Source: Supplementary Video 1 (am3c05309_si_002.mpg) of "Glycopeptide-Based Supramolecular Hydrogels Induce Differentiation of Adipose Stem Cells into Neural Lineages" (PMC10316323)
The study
The authors make hydrogels from a short peptide carrying a sulfated sugar (Fmoc-FF-GlcN6S). Assembly is triggered by heating and cooling (T method) or by a DMSO-to-water switch (S method), and culture medium then sets the gel. They test how cells behave on these gels without added differentiation factors.

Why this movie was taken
It follows live cells on the surface of the T-method glycopeptide gel. Companion videos show the S-method gel, the peptide gel without sugar, and tissue culture plastic. The caption says only "live cells"; the text links the videos to human adipose derived stem cells. It is a single panel of unstained, label-free transmitted light, probably from an inverted contrast microscope. The caption says 11 days; "11 days" is printed in the last frame, but the first shown frame has no time label. Frame interval, continuity between days and scale are not given.

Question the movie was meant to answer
How do the cells attach, change shape and arrange themselves on this gel over the culture period?

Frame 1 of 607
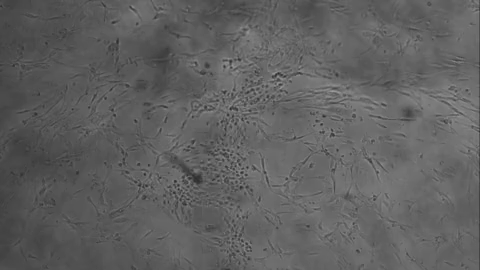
Human adipose derived stem cells, presumably the cells filmed here, are sitting on a soft bed of self-assembled peptide nanofibres that display a sulfated glucosamine. On other substrates these mesenchymal cells attach through integrins, flatten, and pull on their surroundings with actomyosin, so adhesion and stiffness together set their shape. The peptide has no classical integrin-binding motif. Attachment therefore probably relies on proteins adsorbed from the medium or secreted by the cells, which the sulfate groups may help to hold, much as sulfated glycosaminoglycans do in natural matrix. The experiment asks whether this surface alone, without differentiation factors, directs attachment, shape and arrangement.

The culture is already well past simple settling: many cells are spindle-shaped with long processes, so they have found enough grip to polarise. Some lie side by side in streams leaving a central crowded zone, and others meet end to end in loose, open chains. That central zone holds many small, rounded cells, which could be poorly attached, dividing or dying; a single unstained frame cannot say which. They may have collected in a dip in the gel, since patches of blur suggest an uneven surface. With no time label, the culture's age here is unknown.

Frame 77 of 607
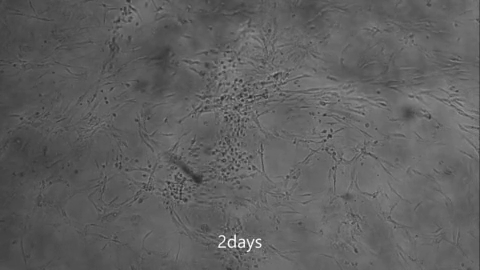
The spindle-shaped cells are active and rearranging, linking into longer strands around open spaces. On one flank of the crowded zone, neighbouring cells now meet at branched junctions. On the other, strands lengthen beside the rounded cells. The cells probably crawl, touch and hold on to one another while pulling through actomyosin, which on a soft fibrous gel can also draw neighbours along: on fibrin, human mesenchymal cells displace the matrix several cell lengths away (PMC2711623). Whether the gel itself deforms here cannot be seen.

The rounded cells redistribute as groups. The cluster beside the blurred rod tightens, and others appear beyond the upper end of the crowded zone, so the supposed dip is not holding them all in place. Within the groups the rounded cells change places from one moment to the next, while the spindle cells beside them hardly shift, so most are probably not gripping the gel at all. Such a large rounded population persisting throughout makes division an unlikely explanation for most of it, since mitotic rounding usually lasts about an hour. Weak or absent attachment fits better, with fluid motion moving them, though some could be dying. The printed label now puts the culture at two days, so spreading and polarisation occurred early.

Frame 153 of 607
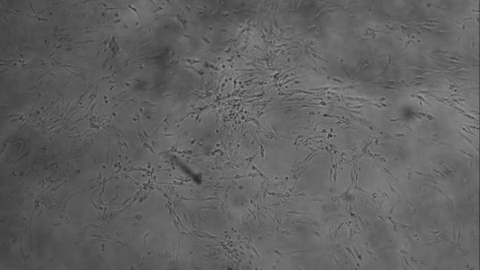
The loosely held rounded cells are leaving the crowded zone, while the anchored spindle-shaped cells keep their network. The cluster beside the blurred rod disappears within a few frames; as it goes, a similar group turns up just above the rod and soon merges with the upper core, so it probably shifted as a unit. The lower half of the zone then empties quickly, leaving a smaller core at the upper end, and the group farthest below persists longer before it too becomes sparse. Nearby strands and junctions barely move meanwhile, which favours drift of unattached cells above the attached layer and weakens my earlier suggestion that neighbours pulled them along. They could be dead or non-adherent cells carried off by medium movement or exchange; without a viability stain I can't tell.

Mass spreading in place is unlikely, because the cleared area fills with few new spindle-shaped cells; thin strands there may simply have been uncovered.

The whole culture also becomes quieter. The spindle cells' own shape changes shrink steadily, and by the end the rounded cells in the core, which had been changing places continually, hold their arrangement. Cells may be losing motility, or settling into firmer contacts; a shortened interval between frames would look the same.

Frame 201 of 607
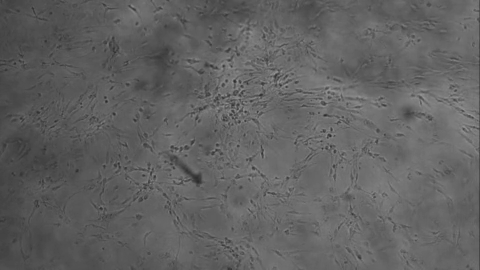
The culture comes close to a standstill. Spindle-shaped cells keep their branched junctions and the long strand leading away from them, and their fine processes barely change either, unlike at two days, when the same cells probed and shifted continually. Stable adhesions alone would not silence that probing, so the cells have probably lost motility, perhaps through cooling, spent medium or stress. If the frames were taken closer together here, the calm would be only apparent.

The rounded cells of the central core now also keep their places, so they have probably come to rest on the gel or on attached cells. Beside the junction, a changing, irregular group settles by about the middle of the interval into a short bead-like row, which then stays put. These cells have probably lodged against attached cells or an edge in the gel, or begun to adhere weakly. They have not spread, so this is not yet evidence of recruitment into the network. A small clump seen only briefly near the strand shows that some loose cells still drift past.

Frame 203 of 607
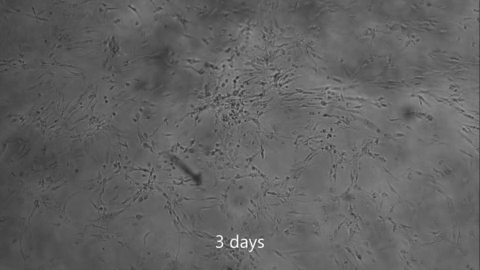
The attached network holds still while one small set of loosely held cells beside the branched junction shifts. Over two frames, the bead-like row breaks into an uneven zigzag. The neighbouring compact cluster, the rounded cells of the central core and the spindle-shaped strands keep their places, so this is a local loss of grip and not movement of the gel or the whole layer. It also corrects my last note: the row had not settled, which weakens the idea that these cells had lodged or begun to adhere. They probably rest on the surface or on each other, free to be nudged by fluid or by a neighbour's process, although active crawling cannot be excluded.

The printed label now reads three days, placing the earlier clearance of rounded cells between the two- and three-day labels. The network's steadiness across the label change argues against a long gap here.

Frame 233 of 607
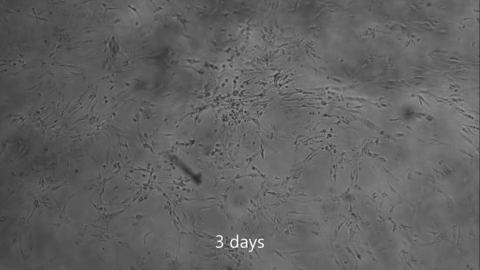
Nearly all cells are now still, and only a few loosely held ones beside the branched junction keep moving. Their row bends and opens, and the cell at its far end stands apart for a time. By the end, the cells form a straighter, more continuous line. Unlike the groups that cleared earlier, these cells remain within about the same short stretch. They are therefore probably tethered to one another, to shared secreted matrix or to a thin process beneath them, while gripping the gel poorly. This refines my last note, which had them simply resting free. In the second half a few more small rounded bodies come to rest near the junction and shift about without spreading. Because the attached neighbours hardly stir, fluid motion is the likelier cause of this movement than pulling by cells.

The central core's rounded cells hold their arrangement, so its earlier loss has stopped. The spindle-shaped strands and junctions show no remodelling, and image change has fallen to roughly a tenth of that at two days. Such a general arrest suggests that the cells' motility has failed, though closer spacing of frames cannot be excluded.

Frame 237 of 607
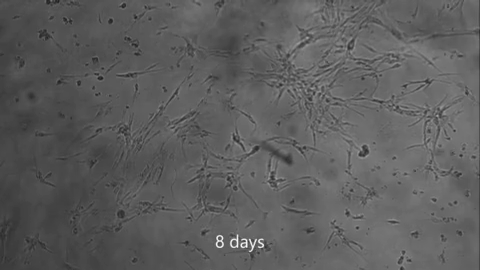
By the eight-day label, the cells have a more clustered organisation: stellate knots with processes radiating outward, joined by taut-looking multicellular bundles across sparsely occupied gel. Five days are skipped and single cells cannot be followed, but the blurred rod and the gel's background shading line up with the earlier view after a turn of about ten degrees and a sideways shift, at unchanged magnification. This is therefore largely the same patch of gel. The large knot stands where the upper crowded core was, and the left-hand knot where spindle cells already ran side by side. The rounded cells that packed the zone below the core are gone.

The pattern fits cells pulling on one another more strongly than they grip the gel. Actomyosin tension through cadherin contacts, or through matrix stretched between clusters, would gather cells into nodes and straighten the bridges; early crowding could decide where nodes form. On fibrin, human mesenchymal cells influence neighbours at a distance by straining the gel between them (PMC2711623). Local proliferation could also build the nodes, and shape alone does not show differentiation.

Rounded cells now lie scattered or in small clumps around the network, so a poorly attached or dying fraction probably persists. Just before the gap, the small row had swung toward the junction with one cell apart again, so its straightening was only temporary.

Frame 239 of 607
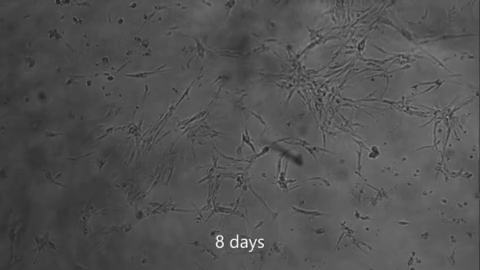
The eight-day network does not visibly reorganise here. Stellate knots, bridging bundles and scattered rounded cells all shift sideways together by the same amount, with their spacing unchanged. This is best read as a displacement of the whole view, not migration or gel contraction, since contraction would bring the knots closer together and collective crawling would not carry every isolated cell equally.

The unchanged geometry means that any actomyosin pull between knots is balanced by adhesion, or acts too slowly to show over two frames. The rounded cells also keep their places relative to the attached cells, unlike the loose groups earlier, but so brief an interval cannot show that they are firmly held.

One refinement to my last note: not all bridges look taut. The strand arching between cells below the large knot keeps its curve, so it is probably gripping the gel along its length or is slack, and tension need not run through the whole network.

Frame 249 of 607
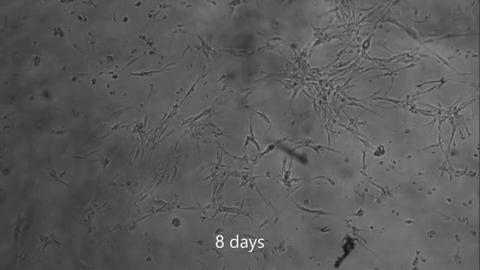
The attached network keeps its knots and bridges, but individual cells within it are adhering and letting go. One small cell in the gap below the long strand pulls in its elongated tail and rounds up early in the interval, then pushes out a short process on the opposite side. That sequence fits loss of rear adhesion, recoil of the cell body and renewed protrusion, as in a crawling cell. Mitotic rounding is less likely, since no pair of daughters appears, but death cannot be excluded.

A forked cell near the centre also splays its lower processes while keeping its upper attachment, so small probes continue within a stable layout.

Grip still differs between neighbours. A large rounded body travels past an anchored bundle, quickly at first and then slowly, and a dark aggregate slides over a branched cell group without visibly dragging it. Both probably drift above the attached layer. This qualifies my last note: not every rounded body is holding its place at eight days.

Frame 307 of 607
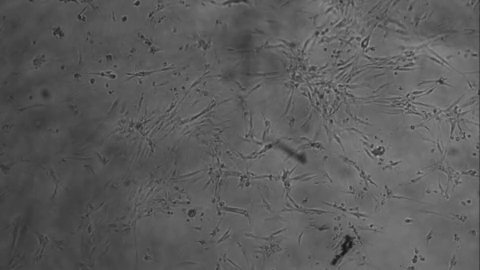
The cells are as active as they were at two days, after the near standstill at day three, and they are rewiring the network: they make new links and give up old ones, so my earlier picture of a stable layout at eight days held only over short stretches. Below the large knot, a small stellate group and its left-hand neighbour start with a gap between them. The neighbour already holds out a short process ending in a rounded body, which stays in place; the stellate group's near side reaches toward it, fine material spans the gap by about mid-interval, and the link then persists as a straight strand. The stellate group also sends a long process downward while the curved cell below extends toward it; they meet later, forming a continuous strand that runs on to cells farther right.

Meanwhile the group's paired upper processes shorten and splay, and a thin strand from the left-hand neighbour fades. Protrusions probably probe the gel, and contacts that hold tension, perhaps through cadherins, are kept while others retract.

The two groups barely approach each other, so the new bridge comes mainly from extension, not gel contraction. The large knot looks looser, with more separately visible spindle cells, which argues against steady compaction.

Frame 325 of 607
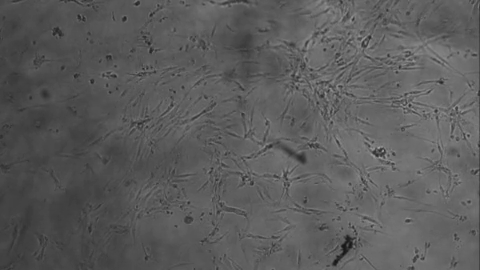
The network keeps trading contacts, and the left-hand stellate knot is now reaching into sparsely occupied gel. A faint, curved projection leaves its outer side early on. By mid-interval it is a straighter, slanting strand running toward scattered spindle cells, and it then persists. The knot barely moves, so the strand probably comes from process extension or cells crawling outward, not from the knot being pulled. Whether it joins those cells is unclear.

Beyond it, a bent, isolated cell thins its lower tail and then largely withdraws it while its upper body stays attached. This fits local adhesion loss followed by actomyosin recoil.

The small stellate group keeps its link to its left-hand neighbour, but its downward process shortens and splays, and the strand to the curved cell below no longer looks continuous. This corrects my last note's implication that the connection would be kept: contact alone evidently does not stabilise a bridge. Elsewhere, cells below the large knot appear to line up into a more continuous strand.

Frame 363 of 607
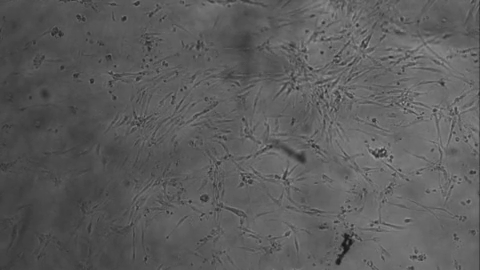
The network keeps exchanging links, and reach into sparse gel proves reversible. The left-hand knot's outward strand strengthens until mid-interval, then breaks up and pulls back into short spindles beside the knot, so my last note was wrong to suggest that it would persist. The knot itself stays put while more aligned cells fan out above it. Probably the strand's far end lost its grip and the cells' own actomyosin drew them back; cells crawling home would look similar.

Links form elsewhere. Above this knot, an elongated cell group and a compact clump join around mid-interval into a strand that lasts. Near the small stellate group, cells beside its left-hand neighbour line up late into a branched diagonal strand, while the stellate group's long right-hand process is lost. Contacts seem to be replaced rather than simply accumulating.

The large rounded body below the left-hand knot sits still for most of the interval, then jumps past attached cells that hold their places. That suggests weak adhesion and a sudden fluid disturbance, though a skipped stretch of recording could also produce it.

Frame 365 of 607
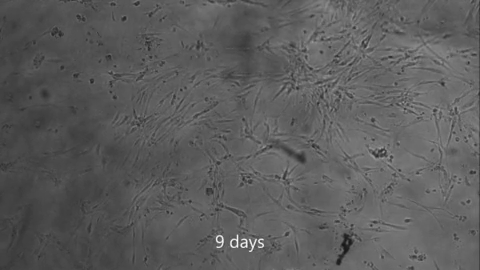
The network crosses the nine-day label almost intact, still trading a few contacts beneath a stable layout. The large knot, the left-hand knot and most bridges match cell for cell, so no long gap is hidden here. About 128 frames separate the eight- and nine-day labels, so if filming was continuous and the labels mark whole days, each frame spans roughly 11 minutes. Strand exchange would then take hours, a plausible pace for mesenchymal protrusion and retraction.

Below the small stellate group, the cell under its downward process now appears to reach the curved strand running right, closing the gap noted earlier. Meanwhile, the upper part of the new diagonal strand looks thinner and less continuous, so my last note may have overstated that link. Both changes are slight and could partly reflect focus.

The large rounded body again shifts toward the neighbouring bundle, which does not move. It is therefore probably still loosely held, although active crawling remains possible.

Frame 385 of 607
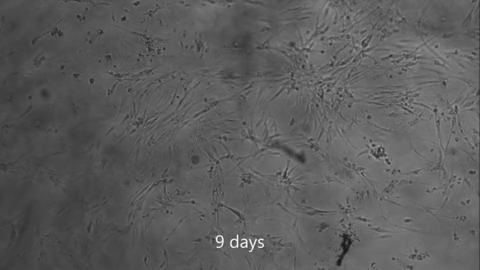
The attached network keeps its layout at nine days while cells locally revise their processes. The spindle cells around the left-hand knot keep their common alignment, perhaps guided by neighbour contacts, oriented matrix or shared tension; nothing here separates these. Above this knot, the elongated cell group puts out a short branch early on, which then persists. The small stellate group bristles with more short processes by the end, while the long slanting strand below its left-hand neighbour shortens or fragments. Probing and loss of contacts thus continue together, without visible inward collapse.

The large rounded body dips slightly along the bundle, jumps back up into the gap beside the forked cell, then almost stops. Its reversal, and the lack of movement in attached neighbours, weaken the crawling option I left open and favour fluid drift followed by temporary lodging.

The dark aggregate right of the stellate group also looks looser, with small bodies trailing from its lower edge. These could be cells leaving or dead material shedding.

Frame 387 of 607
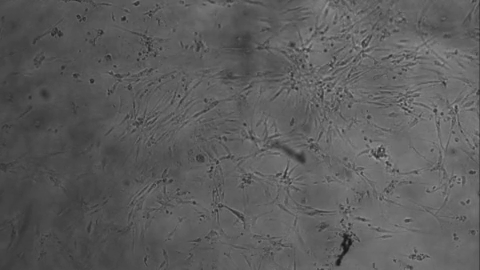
The attached network holds its layout, and the only clear changes involve single cells. A thin, isolated spindle cell below the left-hand bundle loses much of its upper extension. Its body is now a small forked shape, while its lower tail keeps its line and position. That fits release of adhesions at one end and actomyosin recoil toward the end still gripping, with short new probes from the body. If my rough estimate of 11 minutes per frame holds, this took about 20 minutes, much faster than the exchange of whole strands.

The large rounded body moves again, sideways toward the forked cell, which does not shift. My last note's idea that it had lodged was premature; it is probably still free to drift over or beside the attached cells.

The spindle cells that now appear below the bundle were hidden by the printed label, so they are not new arrivals.

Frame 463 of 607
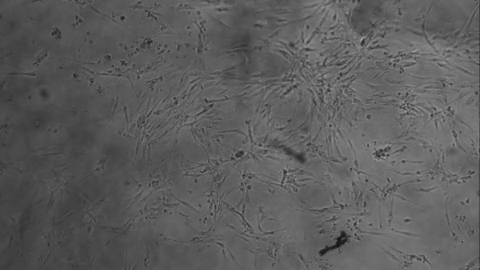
The network keeps its main nodes while cells replace many of the links between them, by my rough frame estimate over about 14 hours. The small stellate group keeps its bridge to the left-hand neighbour but loses its downward process by about mid-interval. Its tight star then opens into a lopsided cluster reaching mainly right, so it is remodelling rather than compacting. Below the neighbour, the stout forked cell gives way to a longer, thinner strand as nearby cells line up with it.

Right of the stellate group, the long diagonal strand lasts past mid-interval and then breaks up, while spindle cells below the large knot form parallel, downward-running files. Turnover of adhesions and alignment by contact or tension probably explain this exchange; oriented matrix could also contribute.

The large rounded body moves quickly toward the upper network, then creeps onward in one direction, so crawling deserves more weight than I gave it. Late on, it becomes smaller, darker and more angular, which could mean shrinkage during death or contact with neighbours; no clear spreading follows. The lower dark aggregate swings by about 40 degrees within a few frames, about two-thirds of the way through, and the cells around it keep their places, so it is probably loose material hardly held by them.

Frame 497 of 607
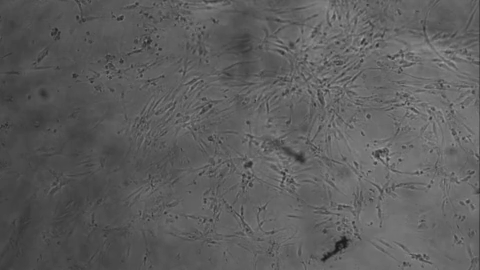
The network is still rewiring, with cells joining end to end while knots loosen, by my rough frame estimate over about six hours. Spindle cells running down from the large knot line up, and by the end form a longer diagonal strand reaching toward the forked cells on the right. Nearby cells also gather into a more upright parallel bundle. Contact guidance, shared tension or secreted matrix could align them.

The small stellate group keeps its left-hand bridge, but its star shape breaks into beaded bodies with thin rightward spindles, continuing the opening noted before. The cell near the right-hand strand withdraws its upward process around mid-interval, and by the same time the curved cell below forks at its tip and stays forked. Retraction and new protrusion therefore continue together.

The shrunken dark body creeps steadily past attached cells toward the stellate group's left-hand neighbour. This steadiness favours crawling or towing over sudden fluid shifts, although slow drift remains possible. It does not spread, so its viability stays uncertain.

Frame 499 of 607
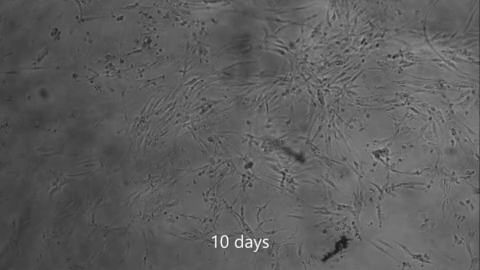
The attached network crosses the ten-day label essentially unchanged. The aligned spindle cells, the beaded remains of the small stellate group and its bridge to the left-hand neighbour all keep their places, so adhesion and tension stay near balance over this short step. About 134 frames separate the nine- and ten-day labels, close to the 128 of the previous day. This supports nearly continuous filming at roughly 11 minutes per frame, and strand exchange taking hours.

Only small adjustments show. Below the left-hand neighbour, compact cells beside the long forked strand rearrange into a hooked group, probably through local probing or a brief change of grip. Far to the left, two isolated thin cells now look almost joined end to end across sparse gel, although focus could contribute.

The shrunken dark body stays beside the neighbour's beaded cells. Two frames cannot distinguish a pause from attachment, and it still shows no spreading.

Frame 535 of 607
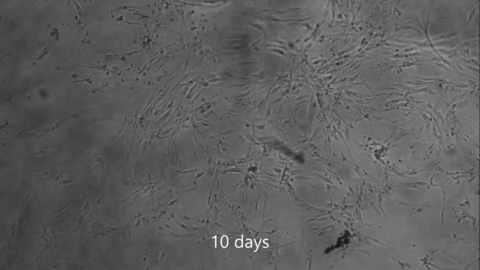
The network keeps exchanging links, over about six and a half hours by my rough estimate. Cells running down and right from the small stellate group join into a curved, beaded strand by about mid-interval. It then persists, linking the group to cells beside the lower dark aggregate and bordering a rounded open space. Meanwhile the forked strand and hooked group below the left-hand neighbour thin out and are largely gone by the later part, so the hooked grouping was short-lived. Tension along cell contacts could hold the new strand in its curve while weaker adhesions let go.

Spindle cells near the lower dark aggregate increasingly point toward it. The aggregate itself rocks one way and then back by about 20 degrees while nearby strands largely hold their places. It swung further and faster during day nine with no pull visible in its neighbours, so loose material shifting in the fluid explains this better than traction by the cells, though weak pulling cannot be excluded.

Far left, the thin cells' apparent end-to-end link is lost, so it was transient or a matter of focus. The shrunken dark body barely advances, so its steady creep has nearly stopped, perhaps through contact with the neighbour's cells.

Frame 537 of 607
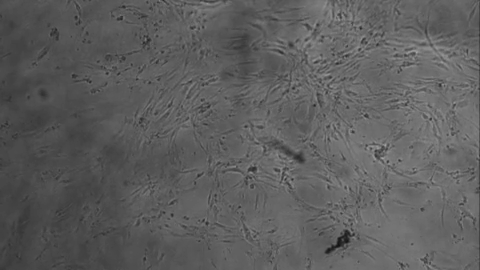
The attached network did not visibly reorganise over this step, about 20 minutes by my rough estimate. The curved strand running from the small stellate group still borders its open space, the bridge to the left-hand neighbour holds, and the lower dark aggregate keeps its tilt. Adhesion and cell tension therefore remain close to balance on this timescale, consistent with whole strands exchanging over hours. The shrunken dark body also stays beside the neighbour's cells, which supports the idea that its creep has nearly stopped, though it still does not spread.

The forked spindle cell group below these two nodes was partly hidden by the printed label, so it is not a new arrival. It shows that elongated, attached cells also occupy the gel there. A thin process to the left of the blurred dark aggregate looks more distinct, but slightly sharper focus could explain that as well as extension.

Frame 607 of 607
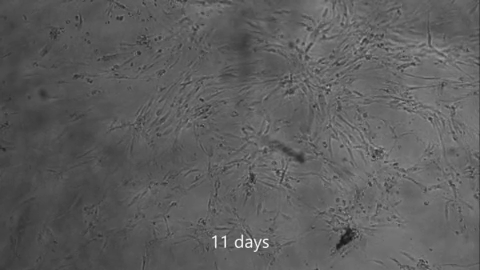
The network ends the movie still trading links. The curved strand from the small stellate group toward the lower dark aggregate lasts through the early part, breaks into separate spindles by about mid-interval, and is gone by the end, so my earlier note that it persists held only for a while. Its cells probably lost grip or contact piecemeal. The left-hand neighbour loses its arching process later and narrows into an upright clump that takes in the shrunken dark body, possibly by contact and pulling.

Meanwhile, spindle cells below the large knot line up toward the compact cluster on the right. Near the lower aggregate, which rotates early and then holds, small rounded bodies become more prominent than spindles; detachment, death or gathering of loose cells could explain this.

The eleven-day label comes under 100 frames after the ten-day one, so my 11-minute estimate is less secure. Cells thus still adhere, align and rewire, but differentiation is not shown.

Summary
Human adipose derived stem cells, presumably those filmed, appear to balance adhesion to the gel against actomyosin pulling and contact with neighbours. Molecules, forces and viability were not measured.

Many cells are already spindle-shaped in the first, undated frame. After the two-day label most rounded, unattached cells leave the crowded zone in groups, probably by drift. Over the same stretch the whole culture quiets, and by the three-day label almost nothing moves.

After a skip to day eight, largely the same patch of gel carries knots joined by multicellular bundles, and the cells are active again. From day eight to eleven the main knots largely keep their places, but their links turn over: processes extend, touch and retract, and strands form and break, probably over hours. The small stellate group opens up, parallel spindle cells surround the left-hand and large knots, and the open gel fills slightly. The layer neither becomes a uniform sheet nor collapses into one aggregate.

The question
The movie answers this partly. It shows cells polarised and attached early (frame 1), a rounded population clearing (frames 77 to 153), near standstill by day three (frames 201 to 233), and a knotted network that rewires through day eleven (frames 237 to 607). Frames 249, 307 and 363 best show retraction, link formation and link loss. Initial attachment is not clearly shown, and days three to eight, when the knots arise, are missing.

The companion videos look very different. On the S-method glycopeptide gel, cells gather into compact round clusters that enlarge, merge and send out spindle cells. The S-method gel without sugar carries mostly small, sparse bodies that change little. On plastic the cells form an aligned, confluent sheet. Assembly method and sugar therefore seem to matter, but each condition is one field with unknown seeding, and stiffness was not separated. Shape alone does not show differentiation.

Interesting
First, the large knot stands where the upper crowded core was on days two and three; fixed gel features line up across the gap at the same magnification. Early crowding, or a dip that collects cells, could seed later knots. The location is well supported, the cause is not. Fiducial beads and unbroken tracking would test it.

Second, the cells almost stop between the two- and three-day labels, then move normally at day eight. The cells on plastic do not slow over their matching stretch. Spent medium, cooling or stress could explain this, as could closer frame spacing. Acquisition times, temperature and gas logs, and a medium change during filming would separate these.

Third, links turn over while main knots stay put (frames 307 to 535). Knots may be adhesion sites rich in secreted matrix; on fibrin, mesenchymal cells strain the gel far enough to guide neighbours (PMC2711623). Turnover is clear, its cause is not. Fibronectin and cadherin imaging, traction measurements and myosin inhibition would test it.

Fourth, rounded bodies behave differently: many leave early, some stay in a row, and one large body moves suddenly, later creeps, shrinks and ends within a clump (frames 385 to 607). Weak adhesion, death or capture by neighbours could explain this. Viability and caspase dyes with controlled flow would separate them.

